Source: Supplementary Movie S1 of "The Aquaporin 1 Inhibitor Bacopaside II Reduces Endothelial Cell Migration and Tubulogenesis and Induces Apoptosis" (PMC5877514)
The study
The authors treat cultured mouse endothelial cell lines (2H11, 3B11) and human umbilical vein endothelial cells with bacopaside II, a plant compound that blocks AQP1 water transport, and test viability, apoptosis, migration and tube formation.

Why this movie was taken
It appears to belong to the tube-formation assay, most likely with 2H11 cells, where the text cites the supplement. In that assay 15,000 cells per well are seeded on a thin matrigel layer in vehicle (1% methanol) or bacopaside II (10 or 15 µM), and loops are counted at 2–3 h for mouse cells. The file has no descriptive caption: cell line, dose, and whether it holds one condition or several in sequence are not certain. The frames look like transmitted light with a blue overlay on cells; the paper does not say what blue reports. Single panel; no clock or scale bar seen in the frames supplied; frame interval not stated.

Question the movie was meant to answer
How do endothelial cells seeded on matrigel move and arrange themselves over time, and does bacopaside II affect this?

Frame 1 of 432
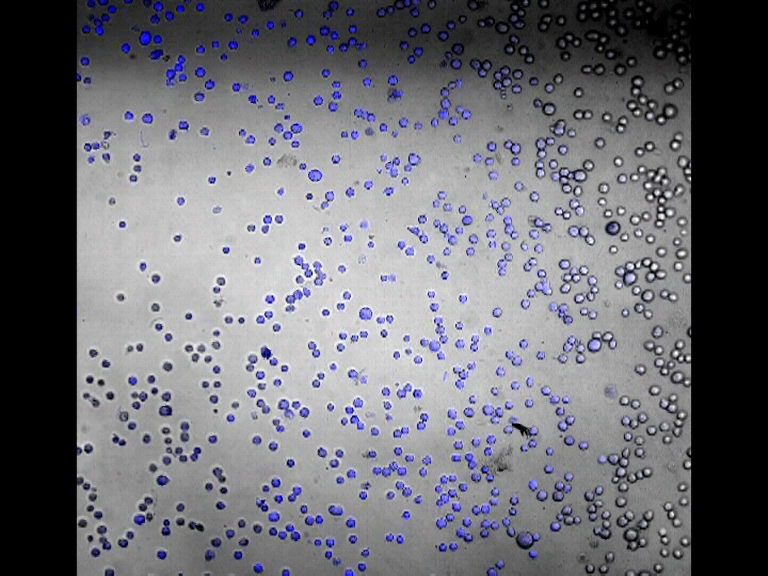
These are endothelial cells, probably the mouse line 2H11, just settled on a thin bed of matrigel, a basement-membrane gel rich in laminin and collagen IV. On such gels, endothelial cells normally bind the matrix through integrins, spread, pull on it with actomyosin, and crawl toward one another along the strained gel until they join into cords that enclose open loops, within a few hours for mouse lines. AQP1 lets water cross the plasma membrane quickly. In other migrating cells it gathers at the leading edge, where water entry is thought to help protrusions swell forward, so blocking it with bacopaside II could slow the crawling that builds the network. Which treatment these cells received is not stated.

For now the cells are still individuals: nearly all are round and smooth-edged, as expected after detachment, with no clear protrusions, elongated bodies or cords. They lie scattered, with some pairs and small clumps that could simply reflect how they landed. A few are markedly larger, perhaps polyploid cells or tight doublets. The overlay signal fades across the field along with uneven lighting and focus, so I would not read it as a difference in cell state. Neither AQP1 nor water flow is visible; shape and position are the readout.

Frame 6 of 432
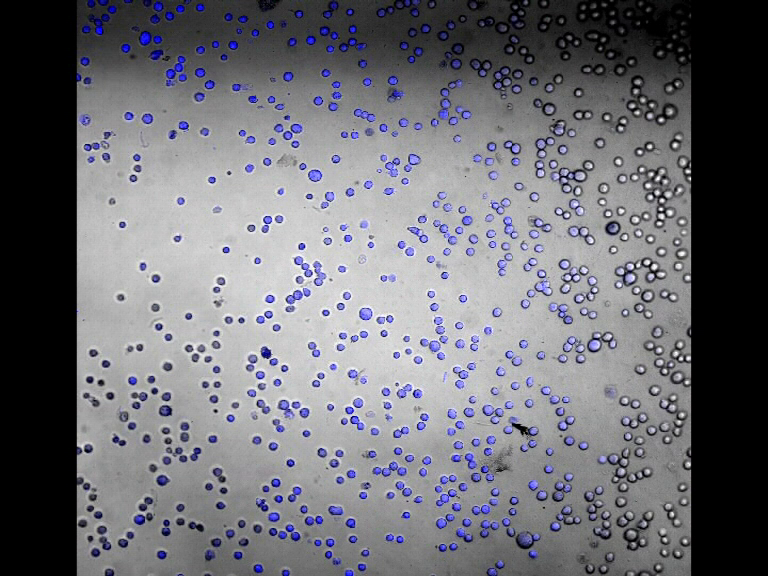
The endothelial cells show no new behaviour here, because this is the same recorded image as the opening one: every cell keeps its exact place and shape, and only the playback of that image sharpens. The movie holds each exposure for six or seven frames, so the stillness is not a biological pause.

It therefore cannot show a lag before spreading, or that the cells are already gripping the matrigel rather than resting loosely on it. In general, newly plated cells need time for integrins to engage laminin and collagen before actomyosin can pull on a gel, but whether these cells wait or start at once must be read from later exposures. Nor does it say anything about AQP1 block. What the image does give is the baseline: round single cells, pairs and small clumps, placed as they landed, against which later movement can be judged.

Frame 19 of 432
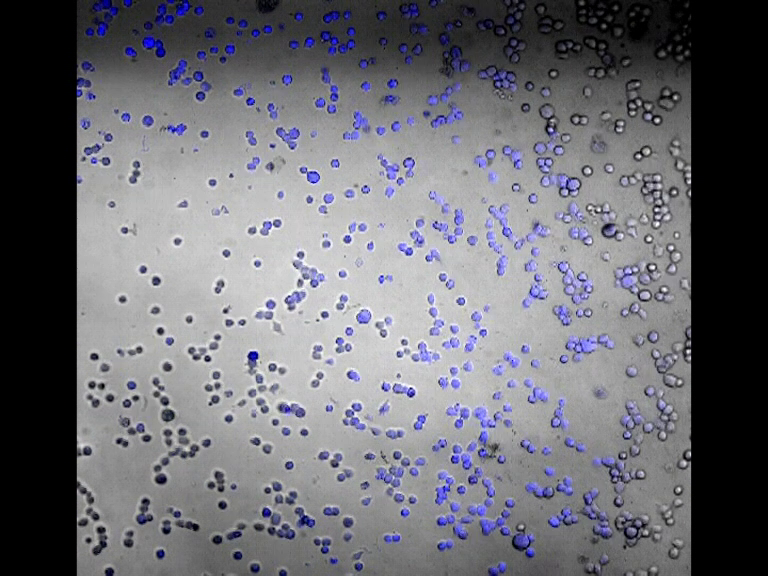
The endothelial cells have begun to gather, the first step from scattered cells toward cords. Neighbours a few cell widths apart have closed the gaps, turning loose groups into touching clumps and short, beaded chains, most clearly where cells are dense. The closing starts in the first new exposure after the opening one, so no lag is visible. Widely spaced cells mostly remain single, and several of the largest barely move. Because nearby cells move in different directions toward one another, fluid drift alone is an unlikely cause.

Most cells are still rounded, though some outlines in the dense region are angular or drawn out, and one clump there is already flattening around a large cell. Probably integrin-anchored cells are extending short, thin protrusions and pulling on the soft matrigel with actomyosin, which reels neighbours in before much spreading; cadherins would then hold those that touch. In other endothelial, fibroblast and carcinoma cultures, patterning on matrigel is driven mainly by such myosin II contractility (PMC6834294). The frames do not show gel strain or junctions directly. No closed network exists yet, and without a control the AQP1 effect cannot be judged.

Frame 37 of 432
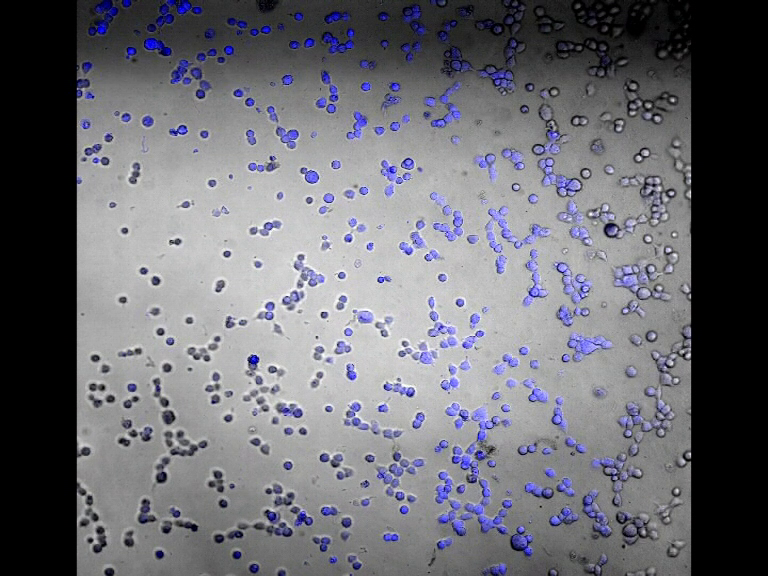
The endothelial cells are moving from clustering into spreading and linking, so clumps are becoming short, branched cords. Where cells are dense, many have lost their round outline and become pear-shaped or angular, with tapered ends pointing at neighbours. One clump has stretched into a pointed, triangular sheet, and some neighbouring groups now join through single drawn-out cells. One large cell that had stayed round has flattened into an oval, so large size does not by itself mean a cell is inert.

Shape changes more than position here. Probably integrin adhesions have matured enough for actin-driven protrusions to hold, while actomyosin tension between anchored cells draws them into lines. Most widely spaced cells stay round and in place, which fits a need for neighbours within reach, through gel strain or direct contact.

Some chains curve around open gaps, but I see no clear mature network. Protrusion evidently works in these cells; whether AQP1 block slows it still needs a matched control.

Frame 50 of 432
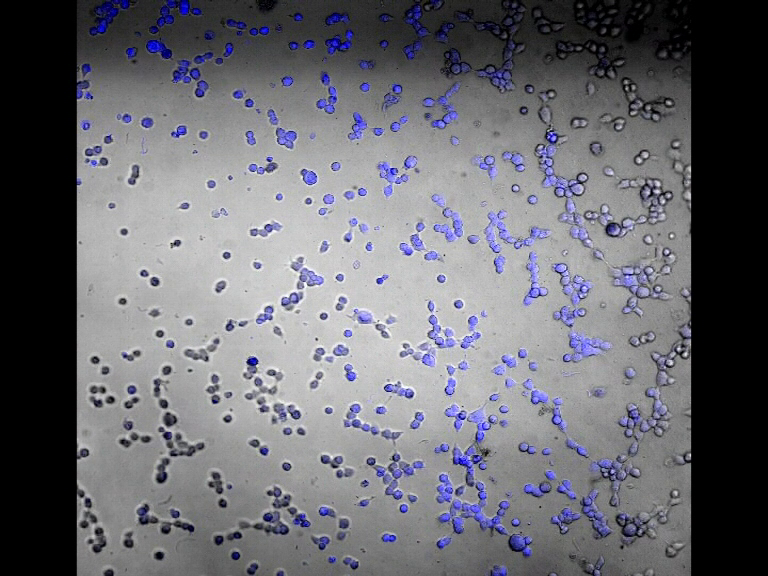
The endothelial cells are now bridging between clumps, so separate short cords are joining into longer ones. A loose row of cells in the dense region has drawn out into a nearly continuous beaded line toward a neighbouring clump. Nearby, a flattened triangular cell reaches a thin process to a round neighbour. Elsewhere, a column of cells now runs on through stretched cells and a fine strand to another clump.

The processes lengthen while most cell bodies shift little, so reach and tension are probably doing more than whole-cell crawling. Actin likely pushes the tips out; once they grip a neighbour or the matrix, actomyosin would pull the link straight. Loose debris moves among cells that keep their places, supporting the idea that the cells are anchored.

Isolated cells mostly remain round and single, so linking still follows local density. Gaps are more clearly bordered, but few look fully enclosed, and the AQP1 effect remains untestable here.

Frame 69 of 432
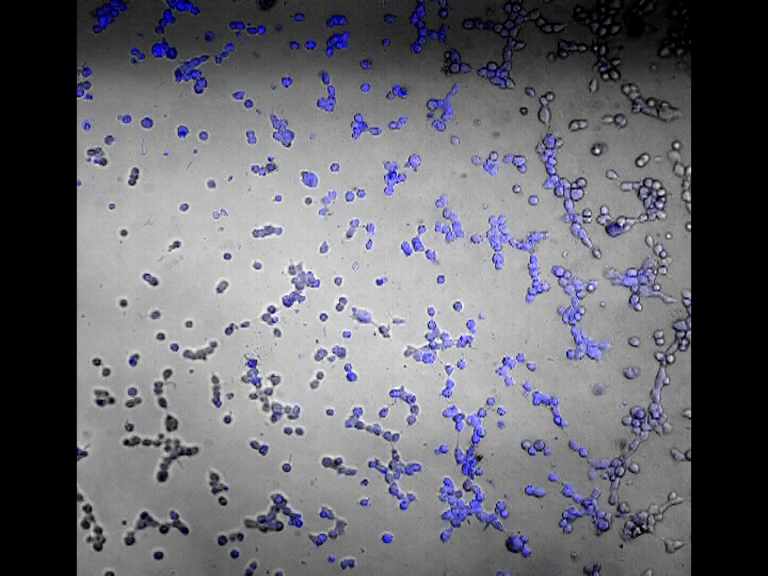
The endothelial cells are now tightening the links they made, and two rings that had nearly closed come apart as they do. Along the dense edge, separate cells have become a long, smoother cord of drawn-out cells, and in several clumps individual outlines are harder to tell apart. A large, formerly round cell has elongated in a curved row that, partway through, reached across to a neighbouring cord on one side of an open space. Farther up, cords and fine threads ran around another space with only about a cell width missing. Elsewhere a hooked chain has formed.

Neither ring completes. The curved row parts from the cord, the arm beside the upper gap draws its end cell inward, and the fine strand from a cord to the next clump is lost; the triangular cell has also drawn up toward its cluster. Probably actomyosin contraction, with cadherin junctions holding neighbours together, shortens well-anchored links and makes weakly attached ones thin, detach or retract. The bridges described earlier were therefore partly provisional.

Isolated cells still mostly stay round. Without a matched control, this selective loss cannot be attributed to AQP1 block.

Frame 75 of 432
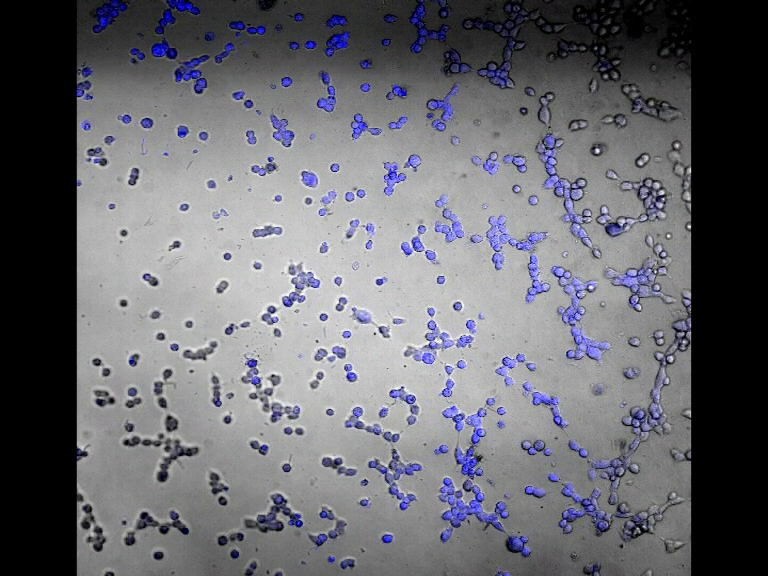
The endothelial cells have not changed since the last note: this is the same exposure, held on screen, so no cell stretches, flattens or moves. What the sharper view does add is detail of the links already made. A fine, straight thread runs from the short diagonal cord to the pair beyond it and on toward the dense-edge clump, and another ties an elongated cell in the debris-laden clump to the group above.

Such threads are drawn out far thinner than a cell body, as expected if two anchored ends are being pulled apart by actomyosin while adhesion at both still holds. A single image cannot show whether they are shortening, holding or about to fail. The curved rows are open, isolated cells are round, and the hold says nothing about the pace of migration or about AQP1 block.

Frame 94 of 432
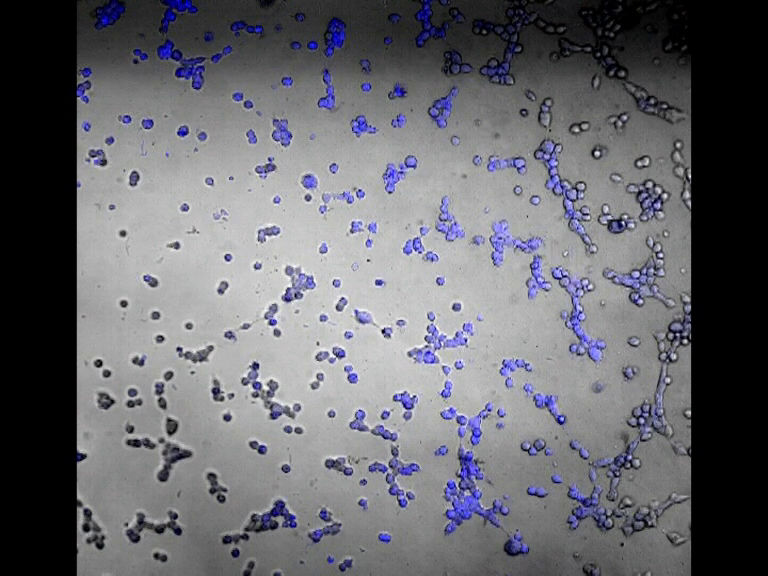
The endothelial cells are doing two things at once: loose chains collapse into knots, while a few well-placed groups link into new cords. In the lower middle, the curved row draws its open arm into a tight knot early on and parts from the chain it was bending toward. The curved row beside the long cord of the dense region likewise splits into a compact clump and a smaller separate group. The debris-laden clump closes onto the larger cluster below it, and two small groups farther up join into a short row.

Linking is also clear. In the upper corner of the dense region, two clumps draw out tapered cells that meet, making one long continuous cord. Near the dense edge, two spindle-shaped cells from neighbouring clusters come together tip to tip.

Both outcomes fit actomyosin shortening: cells anchored at two ends are stretched into a line, whereas a chain weakly joined to its neighbours or poorly gripping the gel collapses toward its stronger end. Cadherin adhesion probably favours the rounded clumps, though junctions are not visible. The curved rows noted earlier were therefore not reliable precursors of loops. Without a control, AQP1 block cannot be separated from ordinary pruning.

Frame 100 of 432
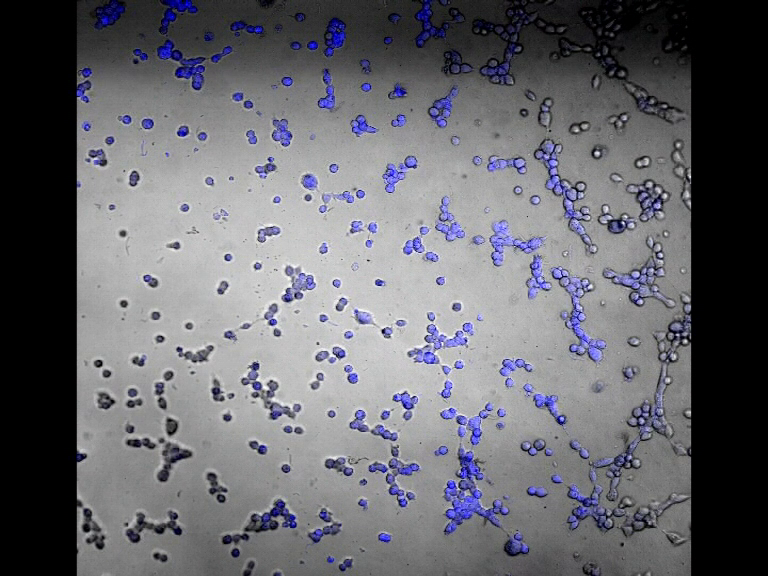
The endothelial cells have not moved since the last note, because the same exposure is still on screen; the hold is a property of the recording and not a stable phase of the network. No clump has tapered, tightened or loosened.

The clearer view shows how the network is built at this moment. The long cords are rows of drawn-out cells, the knots are packed round cells, and the thread from the diagonal cord still reaches the pair beyond it, now very thin. Cells in a line under tension and cells in a cohesive ball can thus sit side by side, probably differing in whether both ends of the group grip the gel or another group. How long any link lasts, and whether AQP1 block slows these cells, cannot be read from one image.

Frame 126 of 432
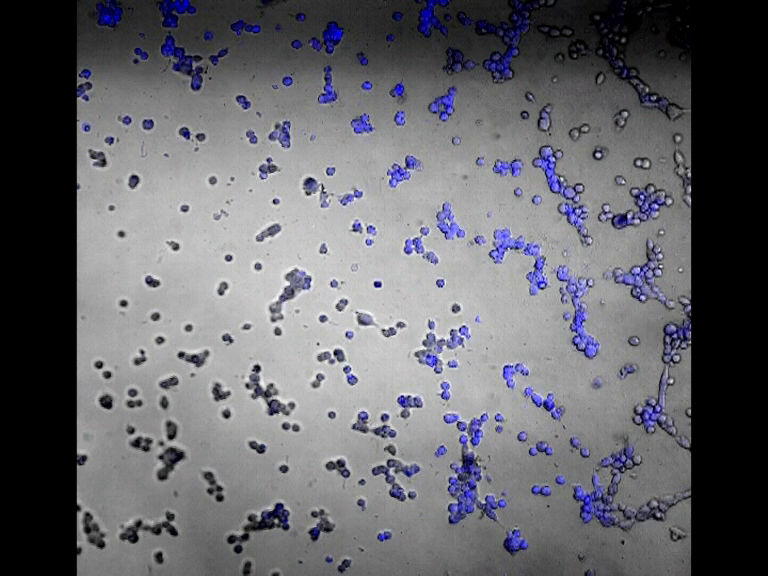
The endothelial cells keep remodelling: anchored cords tighten while weaker links give way. Near the middle, a clump draws the upper cells of its trailing chain into one elongated body, mostly early on, and leaves the chain's far cells behind as singles. In the dense region, a T-shaped group and the clump below it close up into one bent cord.

Near the dense edge, a small ring a few cell widths long comes closest to a loop. A hanging column of cells settles onto the clump below it, while the opposite corner is held only by fine processes where two spindle cells meet; the ring is probably closed for a short time, then those tips draw apart late in the interval. Nearby, the stretched cell joining the long edge cord to its lower cluster thins to a thread. A pair below the central cluster separates, and the thread from the diagonal cord shortens to a stalk with a small swollen tip that no longer clearly reaches the pair beyond.

Actomyosin pull on unevenly anchored contacts would explain both merging and breaking, with thin processes the weakest point. Most isolated cells remain round. Protrusion and contraction continue, but without a control their pace cannot be tied to AQP1 block.

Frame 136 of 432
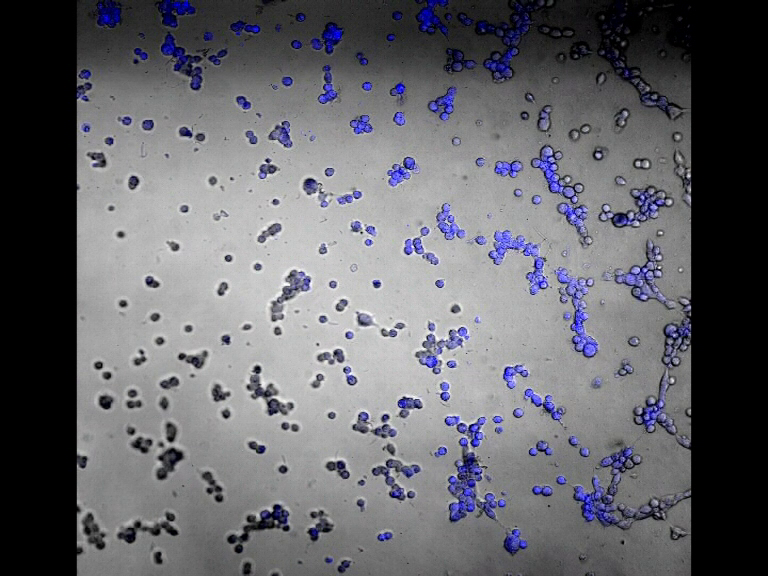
The endothelial cells mostly hold their network through the single new exposure here, with one conspicuous move and no new cord or closed loop. A single round cell beside the diagonal cord jumps about two and a half cell widths toward it without touching it or visibly lengthening. Its neighbours keep their places, so bulk flow is unlikely. A fine process or strained gel may have pulled it in, or it may be a weakly attached cell that slipped.

Elsewhere change is slight. A blurred, elongated group near the long edge cord resolves into separate round cells, though sharper focus may account for this. The stalk from the diagonal cord still points toward the pair beyond without reaching them, and the thread between the long edge cord and its lower cluster still spans the gap. Processes this thin can therefore persist from one exposure to the next, probably because adhesion at the gripping ends still balances actomyosin pull. With only one step recorded, no rate can be given, and none of this reports on AQP1 block.

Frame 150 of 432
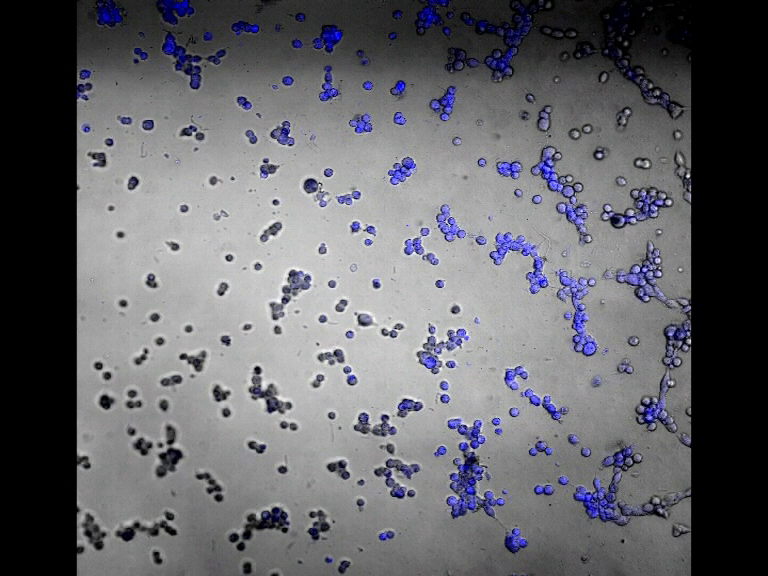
The endothelial cells keep their main cords while one exploratory process is pulled in, so contact consolidates within groups while reach between them falls. Early on, the thin stalk from the diagonal cord withdraws toward the cord without bringing the pair beyond any closer. Its tip probably lacked firm adhesion to gel or neighbour, so actomyosin retracted the process instead of moving the target.

Not every process goes this way. A large teardrop cell in the middle of the field keeps its tail, pointing at two or three small neighbours, without drawing them in. Where cells already touch or nearly touch, contraction shortens gaps: two loose groups left of the debris-laden clump join into a short, compact row. The long edge cord and most single cells hold still.

The round cell that jumped toward the diagonal cord has still not joined it, so approach alone does not ensure capture. No closed loop is clear. Poor process stability could reflect AQP1 block, but weak matrix grip explains it equally well without a control.

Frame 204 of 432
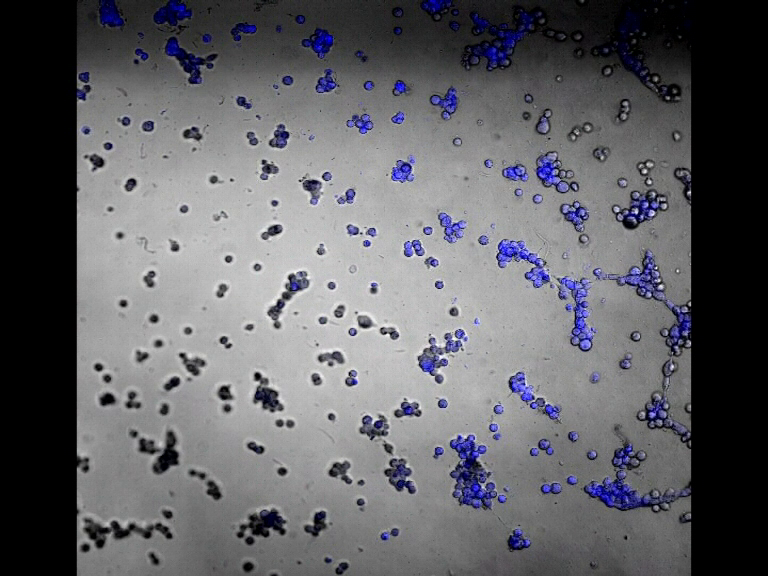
The endothelial cells are sorting into two outcomes: loosely held chains collapse into rounded clumps, while anchored groups keep or build taut links. In the upper dense region, one long chain parts early into two rosettes, and the hooked group near it balls up with its large cell. The column joining the two lowest clusters of the dense edge gives way later; its upper cells round up as the lower cluster merges into a smoother cord, leaving one small round cell between them.

Meanwhile the triangular cluster extends a straight, slender process that reaches a small round cell beside the T-shaped group. That cell now sits at the process tip, with at most fine filaments across the last gap to the T-shaped group, so this is reach from one side more than a finished bridge. Below, a drawn-out connection narrows and looks beaded but holds. Probably actomyosin tension shortens groups until their weakest contact fails, and only firm matrix or cadherin contacts survive the load. The spread tip of the long cord in the upper corner also retracts and rounds.

The round cell near the diagonal cord drifts away, making my weak-attachment reading likelier than capture. No loop clearly closes, and AQP1 block versus poor grip remains unresolved.

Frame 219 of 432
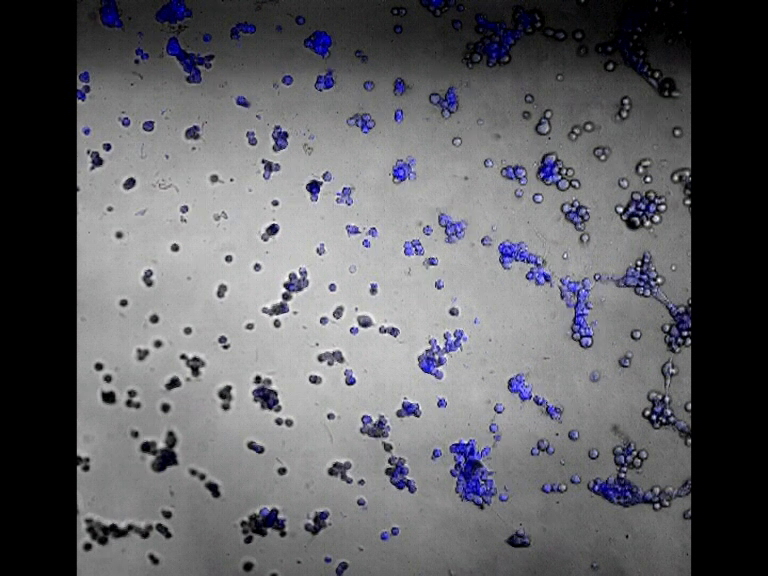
The endothelial cells go on compacting over three exposures, drawing bodies into clumps and leaving thinner links behind. The debris-laden clump tightens until its rim cells are hard to tell apart, and the clump lowest in the field changes from a rounded group around a large cell to a flatter, pointed one. A fine thread still runs toward it from the debris-laden clump.

The strand from the triangular cluster to the edge cluster thins to a thread, and the spindle-like connection below still holds at both ends. The tail of the lower cord stays continuous, with round cells along its flanks. Left of centre, a column's lower cells slide sideways as a row and leave one cell behind.

Probably actomyosin pulls cell bodies into the clumps faster than spreading cells can resupply the bridges, leaving only stretched processes. That these processes persist suggests that their ends still grip the gel or another cell. Single cells stay round and no loop clearly closes. Weak gel grip and AQP1 block remain equally possible without a control.

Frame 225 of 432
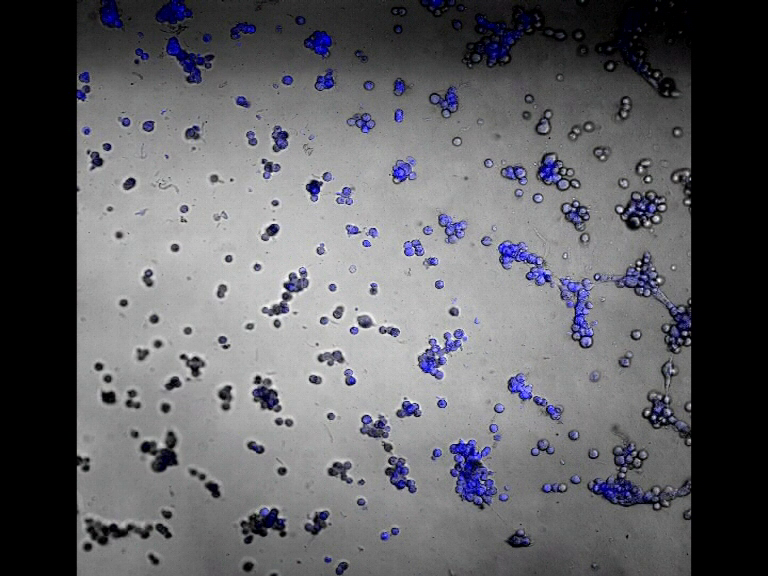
The endothelial cells are shown in the same exposure as the last note, so nothing has moved, rounded or joined; the only change is that the held image becomes sharper. The stillness is not a pause in remodelling and cannot be attributed to AQP1 block.

The sharper image helps with what the clumps are made of. Many, including the lower part of the T-shaped group and the large cluster in the lower middle, show separate round cells at their surface, so they look like aggregates of weakly spread cells and not merged, flattened sheets. That fits strong cohesion with little grip on the gel, though clump thickness and focus hide the centres. The slender process from the triangular cluster with its round tip cell, the thread beyond it and the spindle-like connection below are all still present in this image.

